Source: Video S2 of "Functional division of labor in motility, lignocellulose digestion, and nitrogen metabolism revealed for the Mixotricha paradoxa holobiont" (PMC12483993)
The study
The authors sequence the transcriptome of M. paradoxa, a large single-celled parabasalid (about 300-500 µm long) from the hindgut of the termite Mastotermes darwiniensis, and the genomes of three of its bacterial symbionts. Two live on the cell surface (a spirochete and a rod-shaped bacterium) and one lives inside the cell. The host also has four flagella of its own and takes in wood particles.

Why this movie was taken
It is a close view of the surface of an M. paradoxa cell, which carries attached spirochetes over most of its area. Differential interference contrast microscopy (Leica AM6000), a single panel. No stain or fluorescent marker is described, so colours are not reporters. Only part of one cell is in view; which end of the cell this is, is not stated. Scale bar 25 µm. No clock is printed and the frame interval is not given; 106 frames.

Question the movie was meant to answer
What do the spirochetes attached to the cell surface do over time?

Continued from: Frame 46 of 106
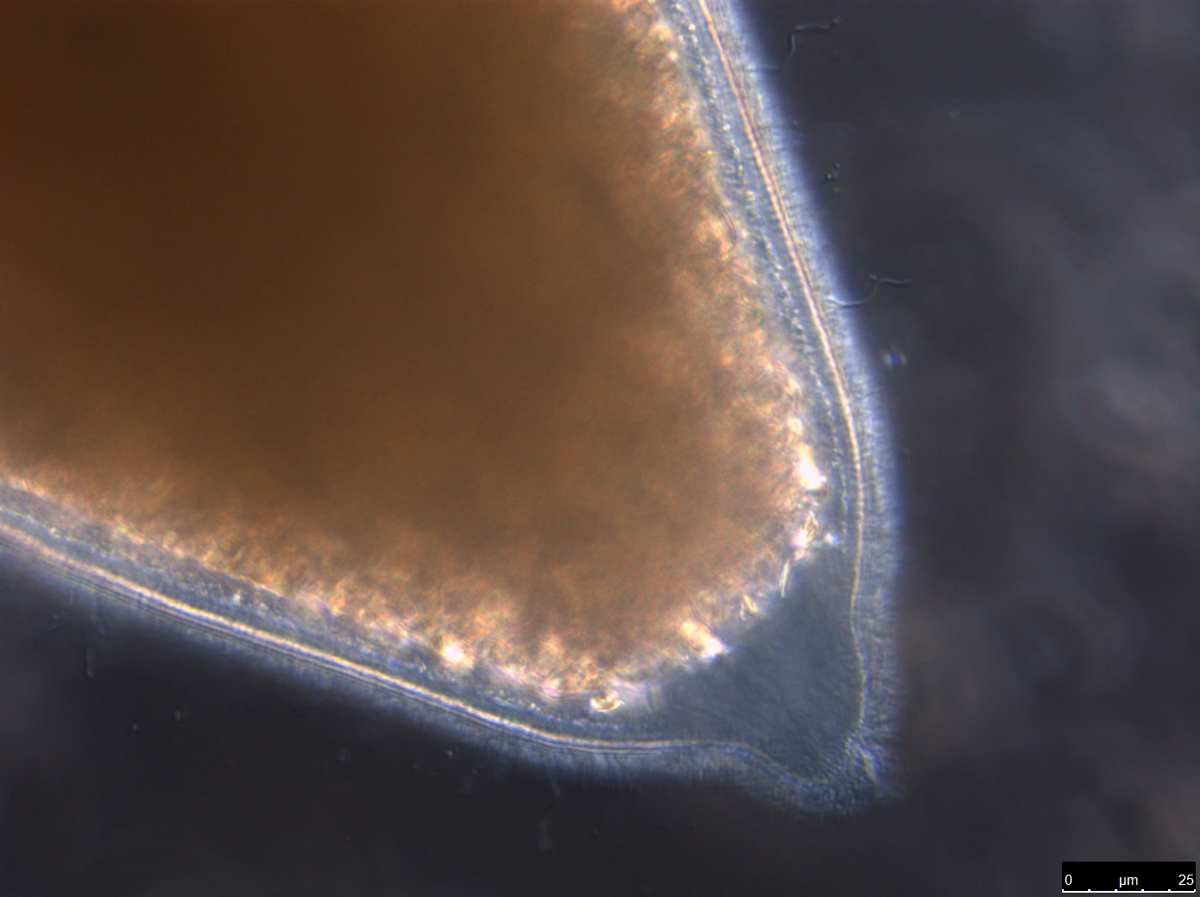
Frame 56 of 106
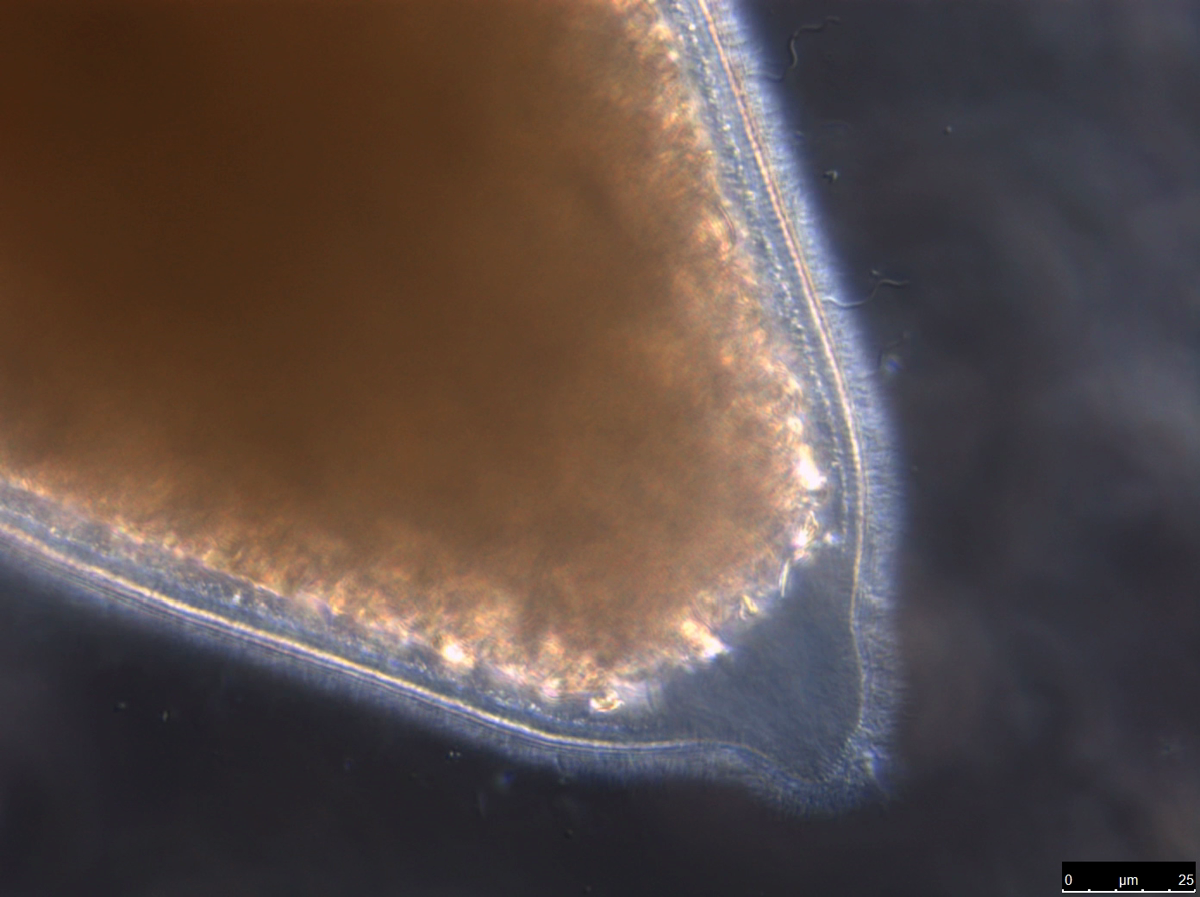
The long cell farthest from the tip swings through and comes back. Within a few frames its stepped body blurs, extends straight out with its end bent at a right angle and its base out of focus, then returns to the stepped shape with its basal segment again entering the coat at the same site. The turn is therefore not always completed in one direction; this time the cell seems to rock back. The other long cell keeps its contact and nearly the same shape.

Tipward of them, a thin, bent line reappears beside the bright spot. It lies farther from the tip than the spot and leans out from the edge of the coat, so it is probably the tethered spirochete seen earlier, with the spot a separate particle, although the join to the host is hidden.

The short cells go on passing waves away from the tip. Beside the clear tip cytoplasm one patch can be followed by eye, shifting about 3 µm in two frames near the end of this stretch. Particles by the opposite flank rearrange in no shared direction that would point to coat-driven flow.

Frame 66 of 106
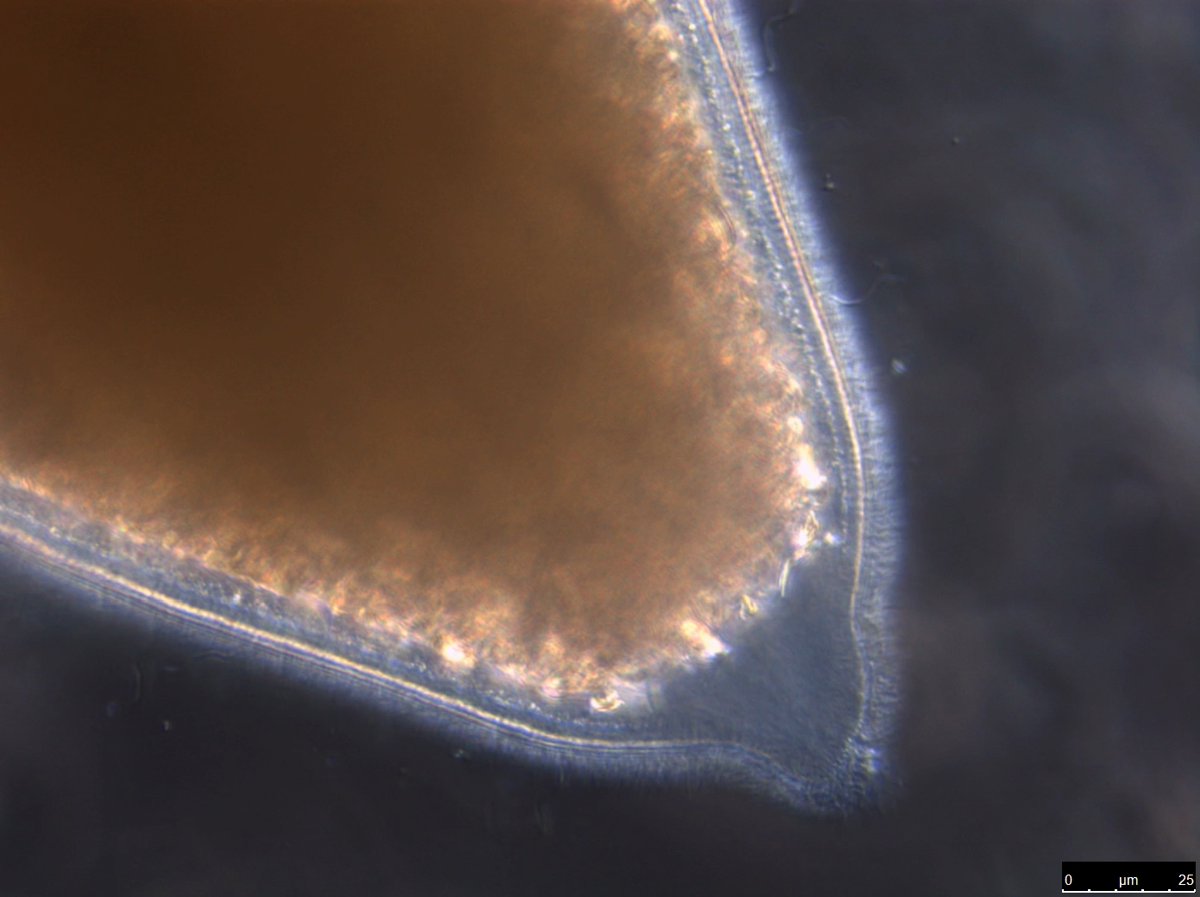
Waves in the coat are now clear enough to follow by eye. Beside the clear tip cytoplasm, a dark patch in the fringe moves about 5 µm away from the tip in three frames, and a second follows the same path roughly seven frames behind, while the cortex beneath does not move. Short spirochetes bending one after another, over and over, would produce this.

The long cell farthest from the tip repeats its swing. Its stepped body fades until only the basal segment shows, still at the same site; then the body returns lying along the coat, hooked away from the tip, and begins to open outward. The nearer long cell keeps its base, but its outer part blurs, probably by tilting out of focus; the bright point beside it is the particle resting against its bend. The compact spot tipward of them barely shifts and has no visible link to the coat, as a loose particle would.

On the opposite flank, the steady long cell comes back into focus at its former place, so it too had swung away and stayed attached.

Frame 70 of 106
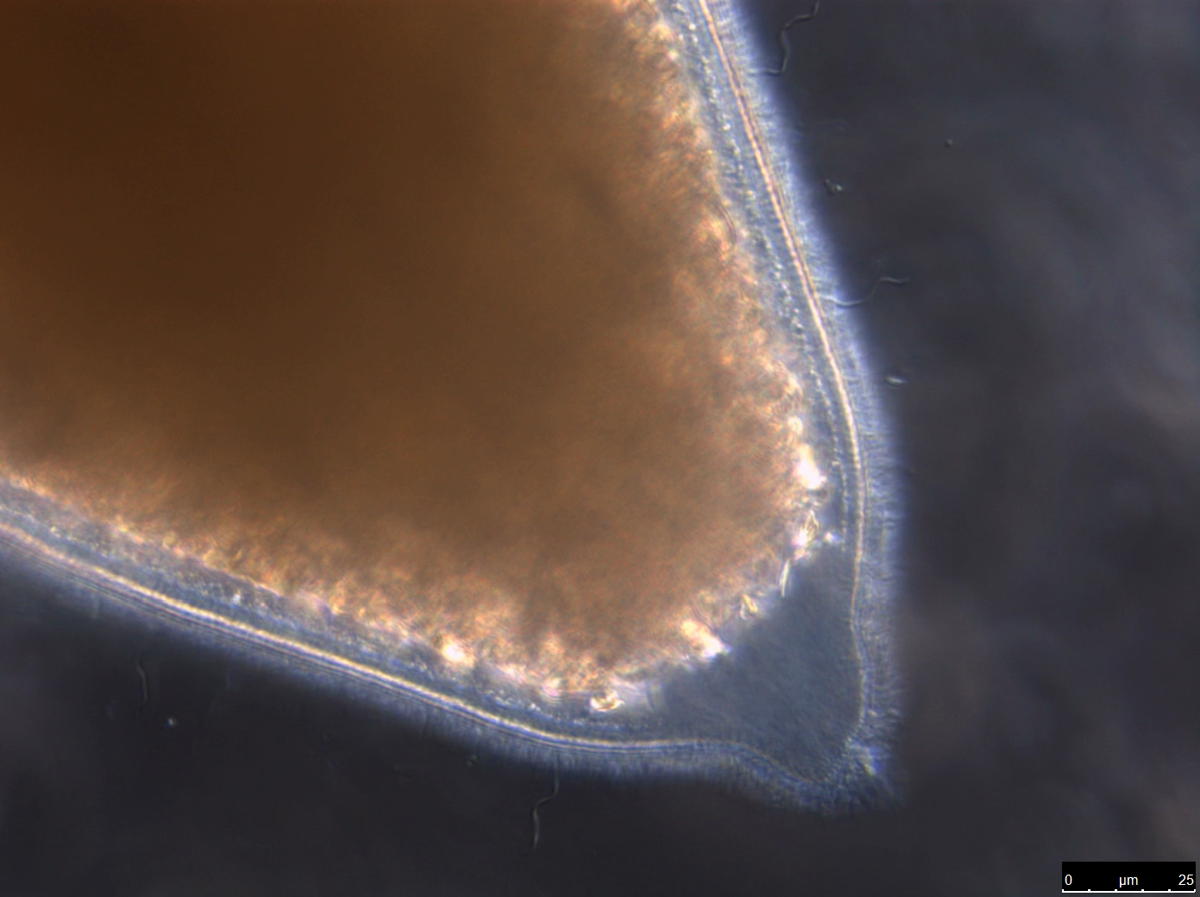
The long spirochetes keep their footing on the host while their free ends sweep through the fluid. The one nearer the tip leaves the coat at the same place, and its blurred outer part sharpens again into a step pointing away from the host. The long cell farthest from the tip opens from a hook close to the flank into an extended, stepped body, with its basal segment plainly entering the coat.

On the opposite flank near the tip, a wavy cell about 15 µm long becomes distinct and projects from the fringe. Its bright basal part joins the coat where it has appeared before, so it is probably another long, attached spirochete. Several cells sharpen together, so a slight focus shift may contribute.

The small object near the tipward flank lengthens into a short rod and shifts slightly toward the tip, more like a loose particle or bacterium than a tethered cell. The short cells continue to pass waves away from the tip, now plainly on both flanks, above a stationary cortex.

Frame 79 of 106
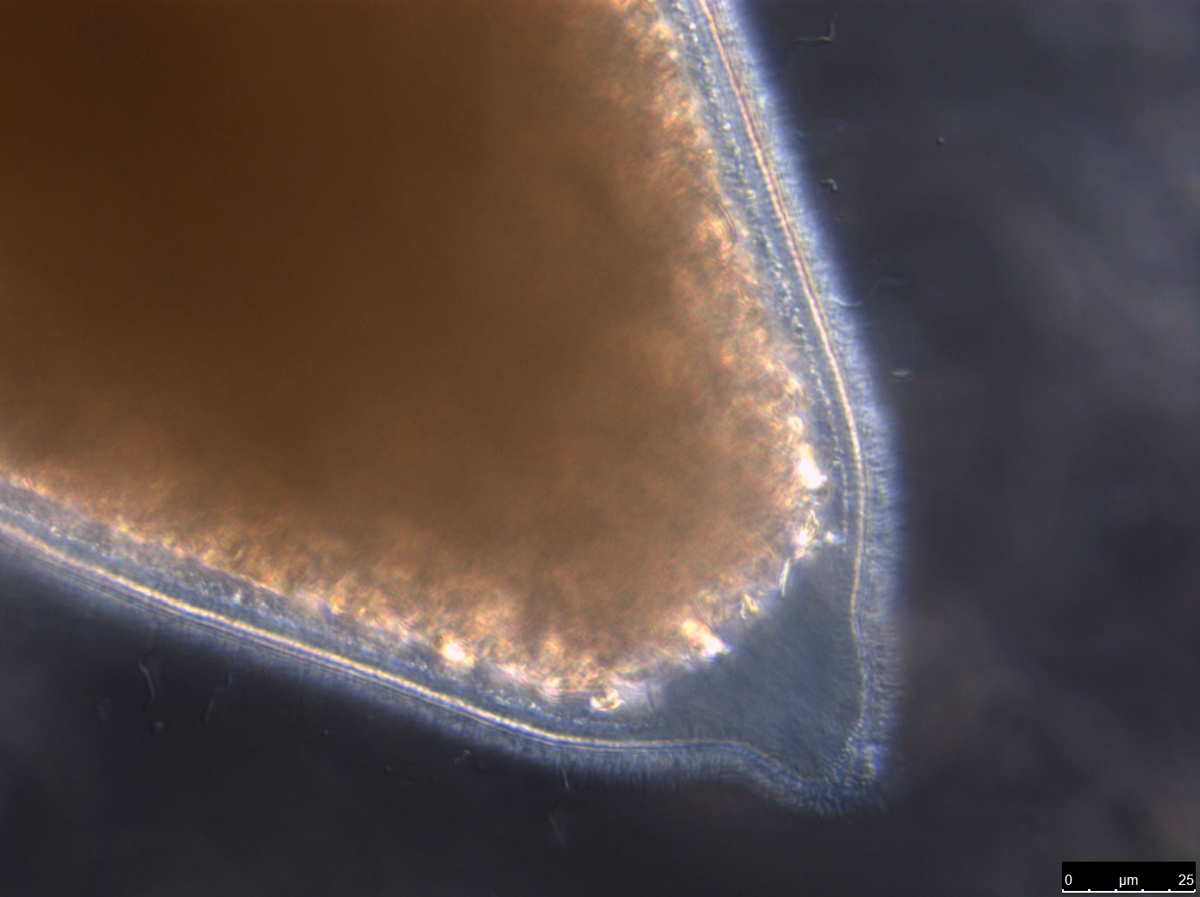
The attached spirochetes sweep at different speeds from fixed bases. The quickest is the long cell on the opposite flank near the tip: it fades, returns, fades and returns again, about once every four frames, each time from the same point on the fringe. The long cell farthest from the tip is slower. Its basal segment still enters the coat at first; then the body swings outward, the base drops out of focus, and the free part is left as a near right angle that looks cut off from the coat. It took the same form earlier and then showed its base again, so this gap is probably tilt and not detachment. The one nearer the tip keeps its base while its outer part blurs toward the end of this stretch.

Farther from the tip on the opposite flank, the steady long cell is joined to the fringe by a thin segment, and a second filament flashes into view beside it. The small rod near the tipward flank drifts slightly back with no link to the coat, as a loose particle would. The short cells still pass waves away from the tip along both flanks.

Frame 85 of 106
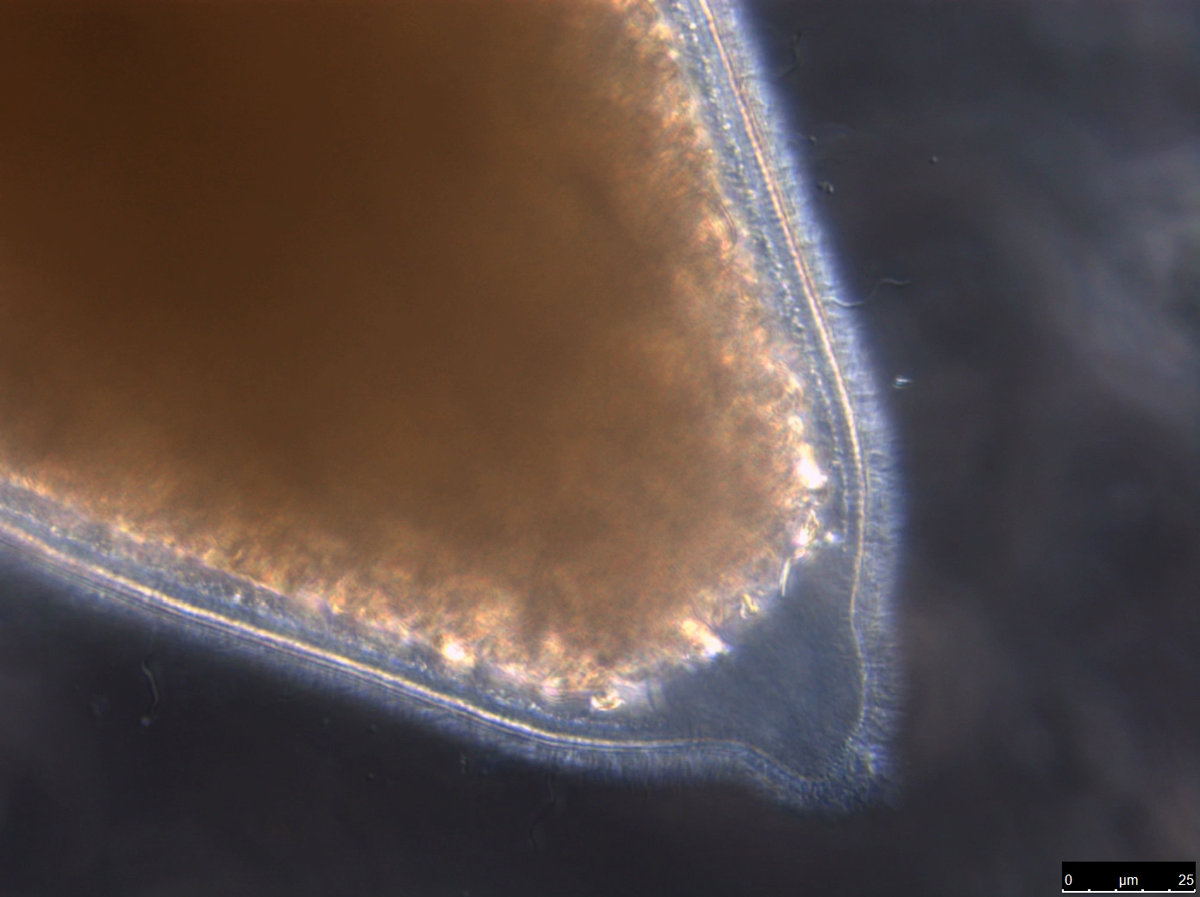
The long cells go on turning about fixed bases while the host stays put. The nearer-tip cell holds its first bend in the same stretch of coat, and its blurred outer part sharpens into a shallow S directed away from the host. The long cell farthest from the tip folds back from a right angle into a fainter hook close to the fringe, and a thin basal segment reappears toward the coat, so it had not come loose. On the opposite flank, the cell near the tip completes another sweep from the same base, and the steady one farther back remains linked to the fringe by a thin segment.

Waves still pass away from the tip through the short cells on both flanks. Loose objects beside this coat creep the other way: about 4 µm tipward for a speck roughly 30 µm from the cortex, and only 1–2 µm for the small rod close to the coat. Slow background drift, braked near the stationary host, fits this better than pumping by the coat, which should move nearby fluid most. Differences in depth could mislead, however.

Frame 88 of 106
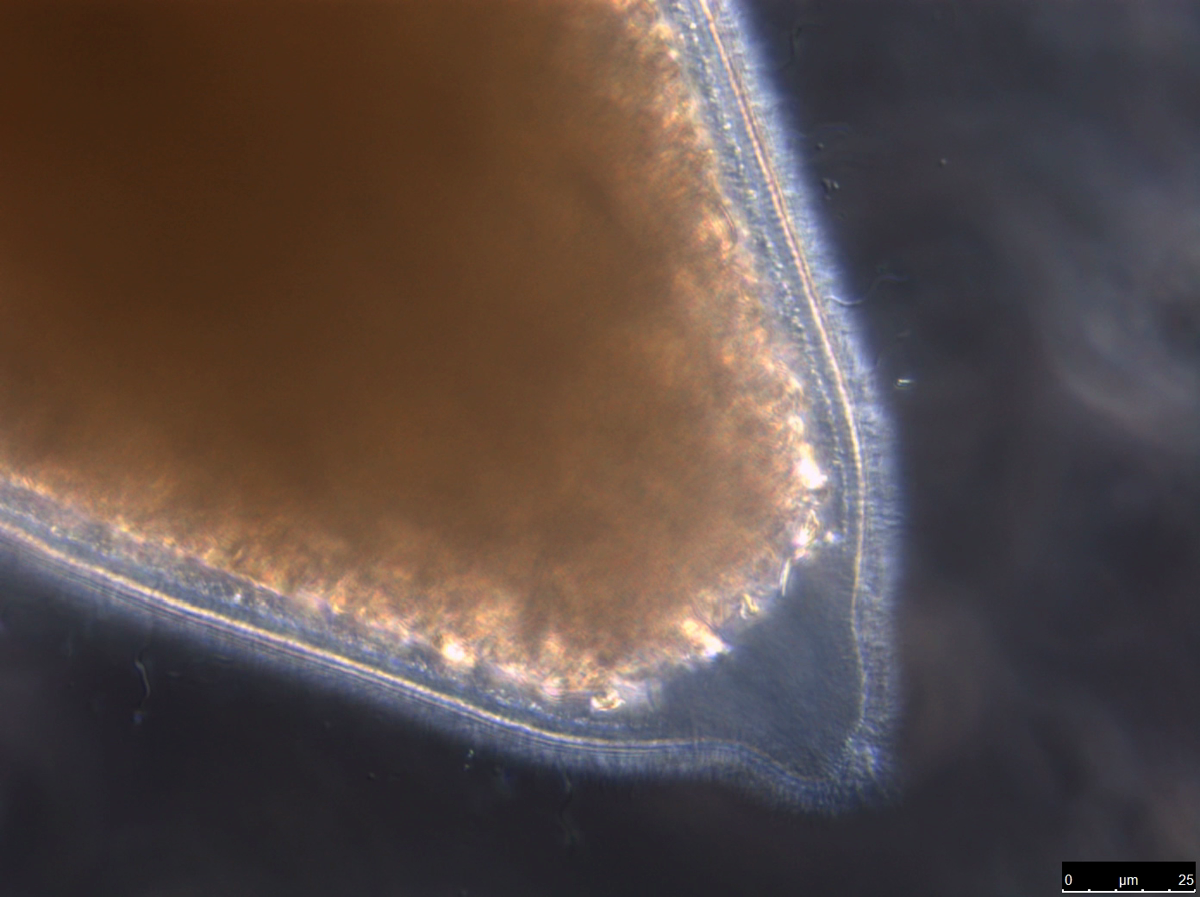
The attached spirochetes keep flexing around fixed points on a stationary host. The long cell nearer the tip holds its first bend in the same stretch of coat while its outer S fades over the last two frames; with the adjoining cortex still sharp, its free end has probably tilted out of focus again. The long cell farthest from the tip is only a faint hook near the fringe. Just tipward of the nearer cell, a thin filament rises from the edge of the coat and bends outward, probably a tethered spirochete turning into view.

The loose material shows no steady flow: the distant speck moves about 2 µm, mainly away from the host, while the small rod hardly shifts. Weak, changeable drift fits this, even though waves of bending still pass away from the tip through the short cells on both flanks. On the opposite flank, the steady long cell bows slightly while its thin basal segment still meets the fringe, either bending actively or turning, and the quick cell near the tip sweeps once more from its usual base.

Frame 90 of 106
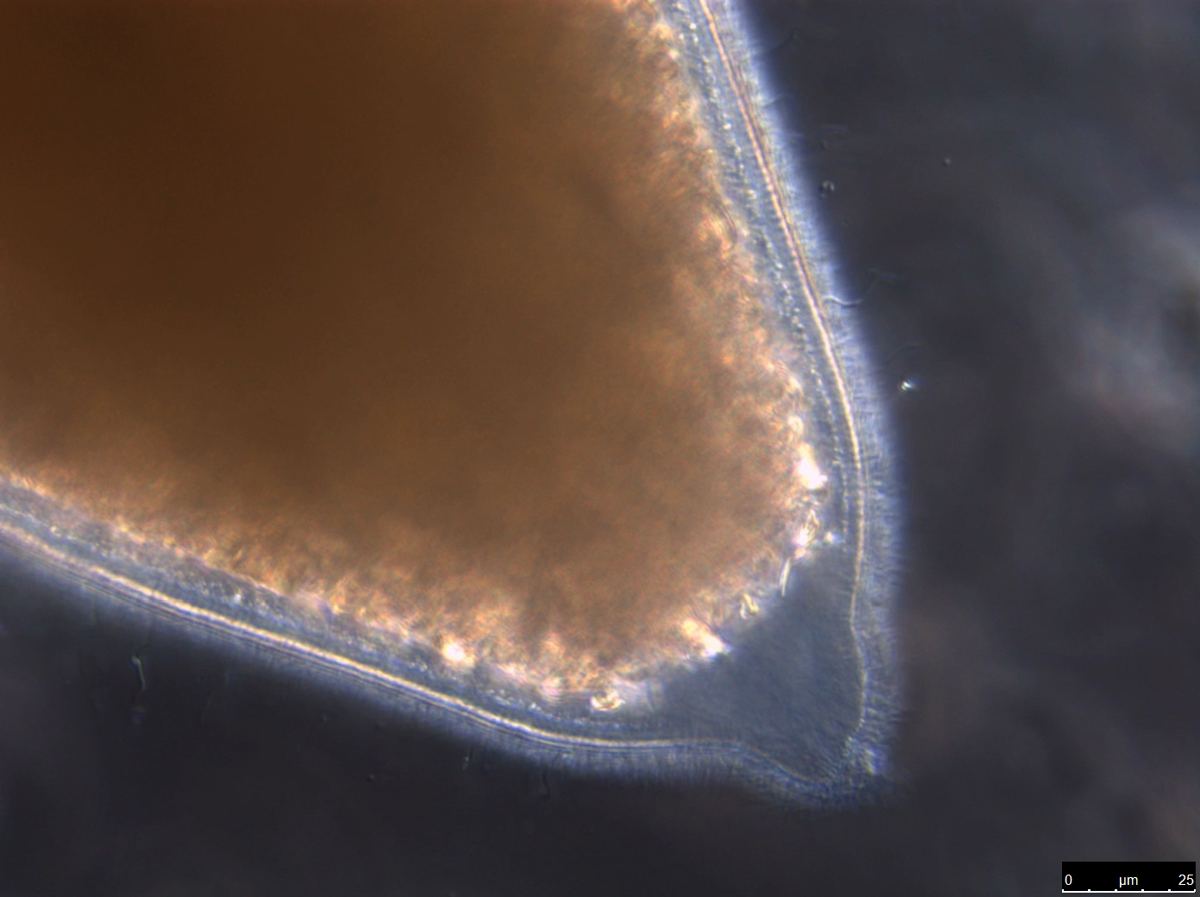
The coat still behaves as anchored, beating cells on a host that does not advance: waves of bending continue away from the tip through the short spirochetes on both flanks. The long spirochete nearer the tip keeps its first bend in the same stretch of coat, while its outer part only blurs further, still pointing away from the host. A loose particle overlapping its second bend gives it a forked look, so this is probably tilt out of focus and not a new shape. The long cell farthest from the tip is also fading out. Just tipward of the nearer cell, the thin filament at the coat's edge now arches outward, which makes another attached spirochete more likely.

The small rod foreshortens to a compact spot and moves only about 1 µm, so it is probably rotating toward end-on, as a loose particle or bacterium could. On the opposite flank, the steady long cell loses its bow and appears shorter and straighter, either by bending or by turning about its base, while the quick cell near the tip drops out of focus.

